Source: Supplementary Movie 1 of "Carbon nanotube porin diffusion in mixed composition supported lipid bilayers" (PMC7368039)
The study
The authors put carbon nanotube porins (CNTPs), short pieces of 1.5 nm wide carbon nanotube that insert into lipid membranes as simplified models of channel proteins, into artificial bilayers of two lipids, DOPC and DMPC. They use high-speed atomic force microscopy (HS-AFM) and simulations to study how CNTPs behave as the lipid mixture is varied. No cells are involved.

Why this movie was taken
It is an example HS-AFM recording of CNTPs in an 85:15 DOPC-DMPC bilayer supported on mica, in buffer at room temperature. There is no fluorescence: colour codes surface height, from black (0 nm) to white (1.2 nm), as on the bar at the right. The paper identifies the distinct bumps standing above the bilayer surface as CNTPs. Single panel, about 300 x 300 nm; scale bar 100 nm. Imaging rate 2 frames per second (0.5 s per frame); stated duration 40 s, although the file's 77 frames span about 38 s. No clock is printed.

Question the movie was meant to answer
How do individual CNTPs behave in the plane of the bilayer over time, and do their positions change?

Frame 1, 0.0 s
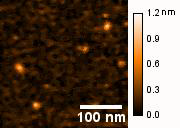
The membrane here is a single DOPC-DMPC bilayer on mica, a stripped-down stand-in for a cell membrane, with carbon nanotube porins as its "channel proteins". Each porin is a short hydrophobic tube held among the lipid tails, and its rim rises slightly above the headgroups, where the AFM tip can feel it. In fluid bilayers, lipids constantly swap places by thermal motion, so an inserted porin should be jostled sideways like a membrane protein, slowed by membrane viscosity and by drag or sticking at the mica. The experiment asks whether individual porins wander, stay confined or stay put.

At the start, about five clear porins stand roughly 0.6-1 nm above the bilayer, mostly 75-100 nm apart, so they are dispersed rather than clustered. They look 15-20 nm wide because the tip broadens a 1.5 nm tube. The porin near the middle is elongated and uneven, perhaps because it moved during the scan or has a close neighbour. Fainter bumps could be shallower porins or noise. The surrounding lipid shows only low roughness and no stepped domains, consistent with one mixed fluid phase, as expected for this DOPC-rich mixture at room temperature. One frame cannot yet reveal mobility.

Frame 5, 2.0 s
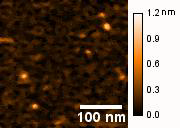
The porins are moving within the bilayer, and not all to the same degree. The left-hand porin has shifted about 20 nm in uneven steps, and the middle one roughly 12 nm, while the tall upper porin and the lowest one have stayed within a few nanometres of where they began. Because these two hold still, drift of the whole sample cannot explain the others' motion. This fits thermal diffusion, with some porins held more firmly, probably by contact with the mica beneath. A shift of 20 nm in 2 s is tiny compared with fluid lipids, which typically cover micrometres in that time, so even the mobile porins are strongly slowed.

The middle porin's elongated shape now looks more like a close neighbour, since a fainter bump appeared about 20 nm beside it in the intervening second. Near the right edge, two bumps change spacing and height, so identities there are uncertain and I would not read the apparent 30 nm shift as one porin's path.

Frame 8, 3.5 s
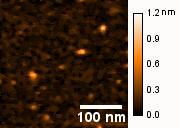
The bilayer is letting its porins wander independently. The left-hand porin moves about 20 nm toward the centre, while the middle one moves about 15 nm the opposite way, so sample drift cannot account for both. Both move in bursts: the middle porin makes most of its shift in the first half second, and the left one pauses before a final step of about 14 nm. Intermittent sticking to the mica could cause this, but ordinary diffusion also gives uneven steps.

The tall upper porin, nearly still until now, shifts about 10 nm, so its earlier hold was not permanent. The lowest porin stays within about 5 nm but looks shorter, perhaps through tilting or sinking slightly; tip noise could do the same.

The upper porin's fainter neighbour smears, then is lost. It may have moved too fast for line-by-line scanning to follow, or stopped protruding enough to detect. A bump now sits about 40 nm from the lowest porin, but its origin is uncertain.

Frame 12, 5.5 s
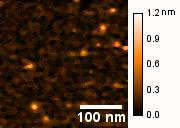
Most porins now jiggle around fixed spots while one roams, so the bilayer gives its porins very unequal freedom. The left-hand porin moves about 18 nm in the first half second and 10 nm in the next, both outward, turns back about 19 nm, then barely moves in the last. It travels some 50 nm in all but ends only about 23 nm from its start; such reversals fit a random walk better than flow or a steady push by the tip.

The middle and upper porins wander roughly 5-10 nm and nearly return, as if transiently confined. The lower pair stays about 40 nm apart, each within a few nanometres, perhaps pinned to the mica. The shorter porin of this pair has regained its height, so it did not sink for good; reversible tilting or scan noise is likelier.

A porin stands clearly beyond the upper one from 4.0 s, where a faint patch lay before, so the "lost" neighbour may never have left. Two bumps near the right edge appear only at the end; porins may have diffused in from outside the scan, or one may have been caught twice.

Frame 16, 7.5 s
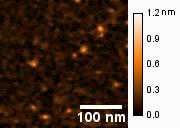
The roaming porin has slowed while the upper right stays restless, so mobility is changing in time as well as between porins. The left-hand porin drifts about 10 nm toward the centre in the first half second, makes a smaller step, then stays within a few nanometres. Temporary adhesion to mica could do this, though a random walk also has quiet spells.

The middle porin and its fainter neighbour shift slightly but stay about 23-28 nm apart, which strengthens the two-porin reading and shows no merging. The upper porin barely moves until a roughly 11 nm step at the end; a fainter bump close beside it changes position too, perhaps a second porin passing nearby.

The porin beyond it smears, then fades, and the right-edge bumps blur into a slanted trail and are mostly gone, as expected if porins move during scanning and some leave the field. The lower pair holds nearly in place while one member shortens again, so height alone is a poor sign of insertion or loss.

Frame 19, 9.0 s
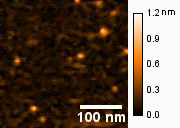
The porins continue to wander independently, and the quiet spell on the left has ended. The left-hand porin holds for half a second, then disappears; by 9.0 s a clear porin stands about 45 nm further out. This could be the same porin after release from a sticking site. However, streaks and a bump near that edge appeared while the original was still visible, so a newcomer is also possible, and I would not join the two tracks.

The middle porin makes one step of about 17 nm amid smaller ones. Its fainter neighbour drops out for a frame and is again about 25 nm away, so the two stay near each other without visibly merging. The upper porin hardly moves until a final step of about 8 nm, while its faint companion shifts to the other side and separates by about 26 nm. This favours a passing porin over a stable pair.

Near the lower edge, a porin apparently moves about 30 nm, then 17 nm, and leaves the field. The neighbouring lower pair stays mostly put, so local anchoring remains likely.

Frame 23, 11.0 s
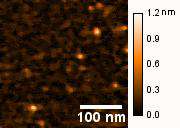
The bilayer now holds most porins nearly still while a few move freely, and the same porin can switch between these states. The upper porin stays within about 5 nm for 1.5 s, then moves some 20 nm in half a second. The middle porin stays within a few nanometres over that step, so drift cannot explain it. Brief trapping at the mica is plausible, but so is chance.

Near the top edge, one porin pauses, then approaches its neighbour in uneven steps, closing the gap from about 52 to 22 nm. They remain separate, so one encounter shows no clear attraction.

The left-hand porin creeps inward, vanishes at 10.5 s, and a fainter bump then lies about 26 nm further along; it may be the same porin, but the gap leaves this open. The middle porin's faint neighbour is lost, and two weak bumps now lie about 28 and 39 nm away, which argues against a stable pair. A newcomer appears at the right edge.

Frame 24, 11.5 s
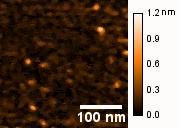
The middle porin, one of the most persistent so far, drops out of detection in half a second, with no comparably tall bump within about 40 nm of its old site. It may have made an unusually long move, been missed between scan lines, or tilted or sunk until its rim no longer protruded. The tip still resolves the lower pair, which stays within about 5 nm, so general loss of contrast is an unlikely cause.

The left side gains distinct porins: two stand about 40 nm apart where one weak bump lay below them, and another lies nearer the lower pair. They may have diffused in or become more prominent, but identities cannot be matched. The upper porin shifts about 9 nm and trails a faint tail, either motion during scanning or a close neighbour.

Near the top edge, a single bump replaces the approaching pair, roughly between their positions. The two could now be too close to resolve, or one may have left; this does not yet show binding.

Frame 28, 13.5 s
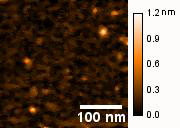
Two porins come close and are resolved apart again, the closest encounter so far, with one of them doing most of the travelling. On the lower left, neighbours about 36 nm apart close to about 28 nm, form a two-lobed bump by 12.5 s and a more compact, taller one at 13.0 s. By 13.5 s two weak bumps stand about 29 nm apart. The inner bump is then within about 4 nm of its 12.0 s position, so it may have stayed near one spot while the outer porin wandered up to it and back. Chance approach and departure explain this without attraction, although the tip cannot show whether they touched, and identities could have swapped.

The porins above and below this pair stay within about 6 nm, so the bilayer's slow and mobile porins coexist within tens of nanometres, favouring local sticking to the mica over region-wide stiffness.

The middle porin does not clearly return. Near the top edge, a second porin is distinct about 36 nm from its neighbour at 12.5 s and about 45 nm at 13.5 s; a faint patch already lay there at 11.5 s, so the two had probably not merged.

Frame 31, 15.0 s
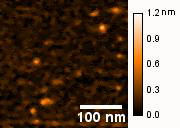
The porin above the meeting pair keeps still and then lets go, while the outer member of that pair starts to roam. The left-hand porin stays within about 3 nm per half second until 14.5 s, then moves some 19 nm inward in the last one; the lowest porin moves only about 3 nm then, so drift is excluded. Its hold was therefore temporary, as expected for brief sticking to the mica, though chance could also produce it.

At 14.0 s a compact, taller bump stands about 7 nm from the outer member's last position and some 30 nm from its partner's. The pair therefore probably did not meet again: the outer porin rose in apparent height while its weak partner went undetected. The outer porin then moves about 14 and 16 nm and ends broad, either blurred by motion or with a close neighbour. A weak bump is again visible near the partner's old spot by 15.0 s, which suits a porin held in one place whose rim is only sometimes detected.

Another faint bump appears further inward at 14.5 s and persists, perhaps an arriving porin. The lowest porin wavers by up to about 8 nm and nearly returns, looking shorter, while two porins near the right edge barely move.

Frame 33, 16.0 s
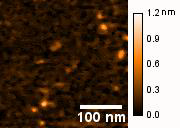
The porins keep moving a few nanometres at a time, and several neighbours draw closer without any clear binding. On the lower left, the broad bump resolves into a compact porin with a fainter extension about 20 nm to one side in two successive frames. This favours the close-neighbour reading over a single blurred porin, although a trailing tip could also draw such an extension. That porin and the lowest one of the earlier notes each move under about 5 nm per half second, yet their gap narrows from about 38 to 27 nm, as chance diffusion allows.

Near the top, a porin takes two steps of about 10 nm and ends roughly 28 nm from the tall upper porin, which moves less. The left-hand porin pauses again after its release, then shifts about 9 nm and smears.

At the right edge, an extra bump appears for one frame before the nearby porin looks larger and taller; perhaps the two met, but the newcomer may simply have left. A broad bump inward of the left-hand porin has uncertain origin.

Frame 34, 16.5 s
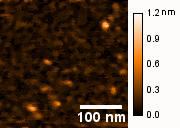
The porins' close pairings break up or rearrange within half a second, so proximity has not locked these neighbours together. On the lower left, the tall porin's site empties and a clear porin stands about 30 nm inward. It may be that porin after a long step, or the fainter extension after moving only about 11 nm, with the tall porin joining the broader bump further left. Either way, the extension no longer sits beside a tall porin, arguing against a stable pair.

The left-hand porin probably shifts about 16 nm inward, while a porin below it moves only about 6 nm, so drift cannot explain the difference. The broad bump inward of it vanishes and remains unassigned.

Near the top, the tall upper porin moves about 6 nm and looks taller as its neighbour disappears; merging is possible, but weak bumps nearby leave escape equally plausible. The enlarged right-hand porin shrinks again, and another bump appears about 36 nm away, compatible with separation or a newcomer.

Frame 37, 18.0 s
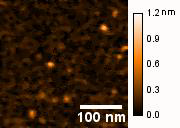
The bilayer now holds several porins almost in place while others keep wandering. The left-hand porin moves about 9 nm inward in the first half second, then stays within 3 nm, and one near the right edge stays that still throughout. Repeated sticking to the mica fits such pauses, though chance could produce the shorter ones.

On the lower left, two porins about 37 nm apart at 17.0 s close to about 24 nm as an elongated bump, then stand some 29 nm apart as distinct bumps. They may be the inward porin and its weak neighbour at 16.5 s, each moving about 10 nm but swapping relative height, so height is a poor identity tag. The lowest-left pair stays 25-30 nm apart, perhaps loosely associated, but 1.5 s is too short to show attraction.

A porin between these groups shifts about 19 nm, then fades. Near the top, a distinct bump reappears about 43 nm from the still-tall upper porin, which weakens the merging idea. Another bump at the right edge is probably a porin diffusing in.

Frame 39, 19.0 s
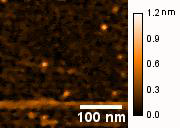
The porins again split into holders and wanderers, and one that had just paused is on the move. The left-hand porin, within 3 nm at the end of the last interval, takes two outward steps of about 7 nm, partly undoing its inward travel. A lower porin moves about 12 nm and then turns to cover another 7 nm. The tall upper porin and two near the right edge stay within a few nanometres, so drift is excluded; intermittent mica adhesion remains a plausible cause.

The lowest pair stays about 30 nm apart, though a weak patch now joins one member. It could be a third porin or scan disturbance.

The raised band at 19.0 s spans the field along the scan lines and is absent half a second earlier, so it is probably a brief tip or feedback disturbance, not a lipid ridge. It crosses the area where two weak porins stood at 18.0 s. Half a second before the band, one of them was still faintly visible near its place and the other was not detected, so the band only hides whether they remain.

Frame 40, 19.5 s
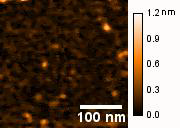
The lowest porins drift apart, which weakens the idea that they are loosely associated. Their gap, 25-30 nm for the past few seconds, widens to about 41 nm as each apparently moves 9-10 nm. The weak patch beside them is gone, so whether it was a porin stays open. The left-hand porin stops again after its two outward steps, and one near the right edge also holds within a few nanometres, while a lower porin moves about 11 nm. Drift cannot explain this mix; intermittent mica adhesion or chance can.

The raised band has vanished completely in half a second, as expected for a tip or feedback disturbance. Two weak bumps lie in or near its former area, each within about 10 nm of where a weak porin stood at 18.0 s. They are probably the same porins, hardly displaced, with rims that the tip only sometimes detects.

The tall upper porin shifts about 6 nm and gains a faint neighbour roughly 24 nm away as the bump beyond it disappears. That could be one porin moving about 43 nm, but the match is uncertain. A right-edge porin broadens, through motion during scanning or a close neighbour.

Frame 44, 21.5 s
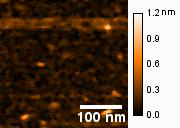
The tall upper porin is now held for 2 s, within about 3 nm, while the left-hand porin wakes again, so the bilayer still has both trapped and mobile porins. The left-hand one barely shifts, creeps about 6 nm inward, then moves some 22 nm outward in half a second and another 7-8 nm. Those near the right edge move only a few nanometres, which excludes drift; release from a mica contact is plausible. The upper porin's faint neighbour fades by 20.5 s without displacing it, so that pairing was brief.

The lowest pair's gap stays near 41-43 nm, jumps to about 56, then returns to about 46, as expected from independent wandering. Above them, a weak bump stays within about 6 nm as its height varies, perhaps a tilting, pinned porin. A nearer-centre porin rises clearly at 20.0 s, weakens, and is gone by 21.5 s; it may have moved away or stopped protruding.

A raised band along the scan lines recurs only at 21.5 s, again probably a feedback disturbance.

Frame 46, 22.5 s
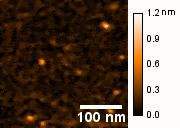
The left-hand porin settles again and a lower one takes over as the mover, so freedom to move keeps passing between porins. After its outward run, the left-hand porin shifts only about 4 nm and then 2-3 nm. In the lowest pair, the left member stays within about 3 nm, then moves some 14 nm toward its partner in half a second. The partner and the right-edge porins move only a few nanometres then, so drift is excluded. Renewed mica adhesion and release fit, as does chance. The pair's gap narrows from about 45 to 33 nm, after widening earlier, which is better explained by wandering than by steady attraction or repulsion.

Above them, the weak bump vanishes for one frame and faintly reappears within about 4 nm, strengthening the reading of a pinned porin whose rim protrudes variably. The near-centre porin lost at 21.5 s does the same: a bump is distinct again by 22.5 s, about 6 nm from where it was last clear, so it probably never left.

Beyond the upper porin, a faint patch grows into a bump, perhaps a porin arriving or becoming more prominent. The raised band is gone by 22.0 s, again unlike a lipid structure.

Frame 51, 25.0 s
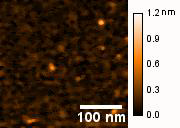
The mobile role passes from the left-hand porin to the upper one, with neither moving as the other jumps. The left-hand porin holds for half a second, moves about 17 nm inward while the upper porin stays within about 2 nm, then slows, ending some 28 nm from its start. By 24.0 s the upper porin, held for about 3 s with a few nanometres of wander, has stepped about 12 nm. Independent random walks with brief mica adhesion still fit.

At 24.5 s the upper porin flares tall and streaked along the scan lines, then is compact and shorter. Disturbed tip contact is likelier than real growth, though a brief neighbour is possible.

In the lowest pair, the left member shifts under 6 nm per step, while its partner, about 8 nm from the field edge, is gone by 23.5 s and probably diffused out. The weak bump I called pinned, seen on and off within about 10 nm of one spot for more than ten seconds, shifts about 8 nm and is then lost; its hold was long, but apparently not permanent. One near-centre bump jumps or is replaced, then disappears.

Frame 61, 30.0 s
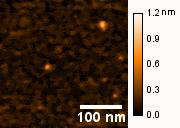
The mobile role returns to the left-hand porin, the upper one is held again, and fewer porins are now detectable. The left-hand porin creeps about 8 nm outward, pauses, then travels some 25 nm further by 28.5 s before reversing about 16 nm, so it ends only about 10 nm from its start. A right-edge porin shifts roughly 14 nm and returns as the upper porin holds within about 5 nm, which excludes drift. Such reversals fit unbiased wandering; mica adhesion could explain the pauses.

Clear bumps drop to two or three by 30.0 s, from about seven around 12-16 s. The upper porin keeps its height, so the tip has not simply lost contact. Porins probably left the field without being replaced, and weak ones may have stopped protruding; the lowest porin hovers at the edge and is gone from 29.5 s.

The upper porin gains a side extension at 28.5 s and looks taller at 29.0 s, from a passing neighbour or disturbed tip contact.

Near the lower right, one weak bump is a long-held porin: it is detected in most frames since 4 s and has crept only about 26 nm in all. A second, seen from 26.0 s, also stays within a few nanometres. The faint one inward of the left-hand porin flickers and shifts, so its identity remains uncertain.

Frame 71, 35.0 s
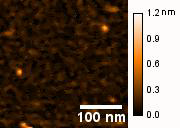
The bilayer again keeps some porins near one spot while a tall one appears far from where the left-hand porin had been held. The left-hand porin stays within about 6 nm until 32.5 s and shrinks to a small bump on the same spot at 33.0 s. By 33.5 s that spot is empty and a similarly tall porin stands about 60 nm further out; it then takes steps of 10-12 nm back and forth, ending only about 6 nm from its 34.0 s position. Sixty nanometres in half a second is more than twice any earlier step of this porin, so ordinary diffusion is unlikely. A different porin may have taken over, helped by a faint bump seen part of the way along, or the tip may have dislodged it.

A weaker bump nearby apparently shifts about 55 nm the same way, but already at 33.0 s, when the left-hand one had not yet moved, and mistaken identity is possible. It is not whole-field drift: the upper porin, after a step of about 10 nm, stays within about 5 nm from 31.5 s.

Near the lower right, the long-held weak bump stays within about 5 nm for 4 s as its height varies, before shifting about 9 nm. The right-edge porin approaches the edge and is gone by 35.0 s, probably having diffused out. At the lower edge a bump shows on and off from 31.5 s and is tall at 35.0 s, near where the lowest porin was lost, perhaps that porin crossing the edge again.

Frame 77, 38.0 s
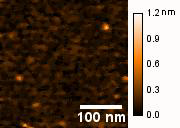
The bilayer ends with most clear porins confined to small steps. The left-hand porin moves about 7 nm and back, then creeps some 14 nm toward the lower pair's old site, never more than about 8 nm per half second. This is far less than the 60 nm jump that preceded it and is the porins' usual pace, so that jump stands out further. It lengthens along the scan line at 36.0 s and is compact again half a second later, so a lasting pair is unlikely.

The upper porin stays within about 7 nm, excluding drift; it ends within about 5 nm of its place at the very start. A weak bump about 50 nm from the left-hand porin creeps nearly in parallel from 36.5 to 37.5 s; local coupling through the membrane or chance could explain this.

The lower-edge porin stays within about 5 nm, without moving further into the field. The weak lower-right one holds, then apparently jumps about 17 nm, while another probably enters nearby.

Overall, positions change by intermittent, independent-looking wandering, without visible lasting clusters.

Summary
Each porin is a short nanotube held among the lipid tails of one supported bilayer, its rim high enough for the tip to detect. Thermal motion of the surrounding fluid lipid should jostle it sideways, while contact with the mica probably slows it.

At 0 s about five clear porins stood well apart. By 2.0-3.5 s some had moved 10-20 nm while others stayed within a few nanometres. From 4.0 to 5.5 s the left-hand porin travelled about 50 nm but ended only 23 nm from its start. Near 11 s the upper porin jumped about 20 nm; from 19.5 to 21.5 s it stayed within about 3 nm. The middle porin was lost at 11.5 s. Two lower-left porins came too close to resolve at 13.0 s and stood apart again at 13.5 s. Clear bumps numbered about seven around 12-16 s but only two or three from 28 s, probably because porins crossed the field edges or stopped protruding. Near 33 s the left-hand site emptied as a tall bump appeared 60 nm away. By 38.0 s most clear porins were making small steps, with no lasting cluster visible. Raised bands at 19.0 and 21.5 s were probably feedback disturbances.

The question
Yes, porin positions change. Individual porins wander laterally in uneven, often reversing steps, with pauses between them. The movie answers this clearly for position change: at 2.0 and 3.5 s porins move by different amounts or in opposite directions, and around 11.0 and 24.0 s one moves while others hold, so sample drift cannot explain it. The reversals at 4.0-5.5 s favour random motion over directed flow.

It answers only partly how they move. Over the first 8 s the left-hand porin's mean squared displacement grows in proportion to time, as in free diffusion at roughly 50 nm² per second. The upper porin is slower, roughly 8 nm² per second over its first 2 s of lag, and its displacement then levels off. Lipids in a DOPC bilayer on mica diffuse at about 3.1 µm² per second (PMC5449062), tens of thousands of times faster. These are rough single-porin values. Half-second frames, fading bumps and crossings break other tracks, notably on the left around 8.5, 10.5 and 33 s, and the cause of the pauses is not visible.

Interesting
1. The upper porin, if it is one porin throughout, ends within about 5 nm of its start and never strays more than about 16 nm from its mean place in 38 s. A freely diffusing porin with the same short-time mobility would stay this close in only about 3% of simulated tracks. A right-edge porin was similarly confined for some 20 s. This suggests a weak trap or local confinement. Confidence: moderate for confinement, low for the cause. Test: repeat with many tracks, on a polymer-cushioned bilayer and at different scan forces.

2. Porins came within 20-30 nm, and once merged visually (12.5-13.0 s), without a lasting cluster. Attraction between them may be weak, though swapped identities could hide short-lived pairs. Confidence: moderate. Test: measure pair-distance distributions and contact lifetimes across porin densities, with faster imaging of small areas.

3. Some weak bumps kept their place for many seconds while flickering in apparent height. A lower-right one was followed from 4 to 34 s, creeping only about 30 nm, and two on the lower left reappeared repeatedly near the same spots. They may be held porins that tilt or sit shallowly, though tip noise or fixed defects could contribute. Confidence: moderate that they persist, low for tilting. Test: scan one line repeatedly over a held bump, vary tube length, and image a porin-free bilayer.

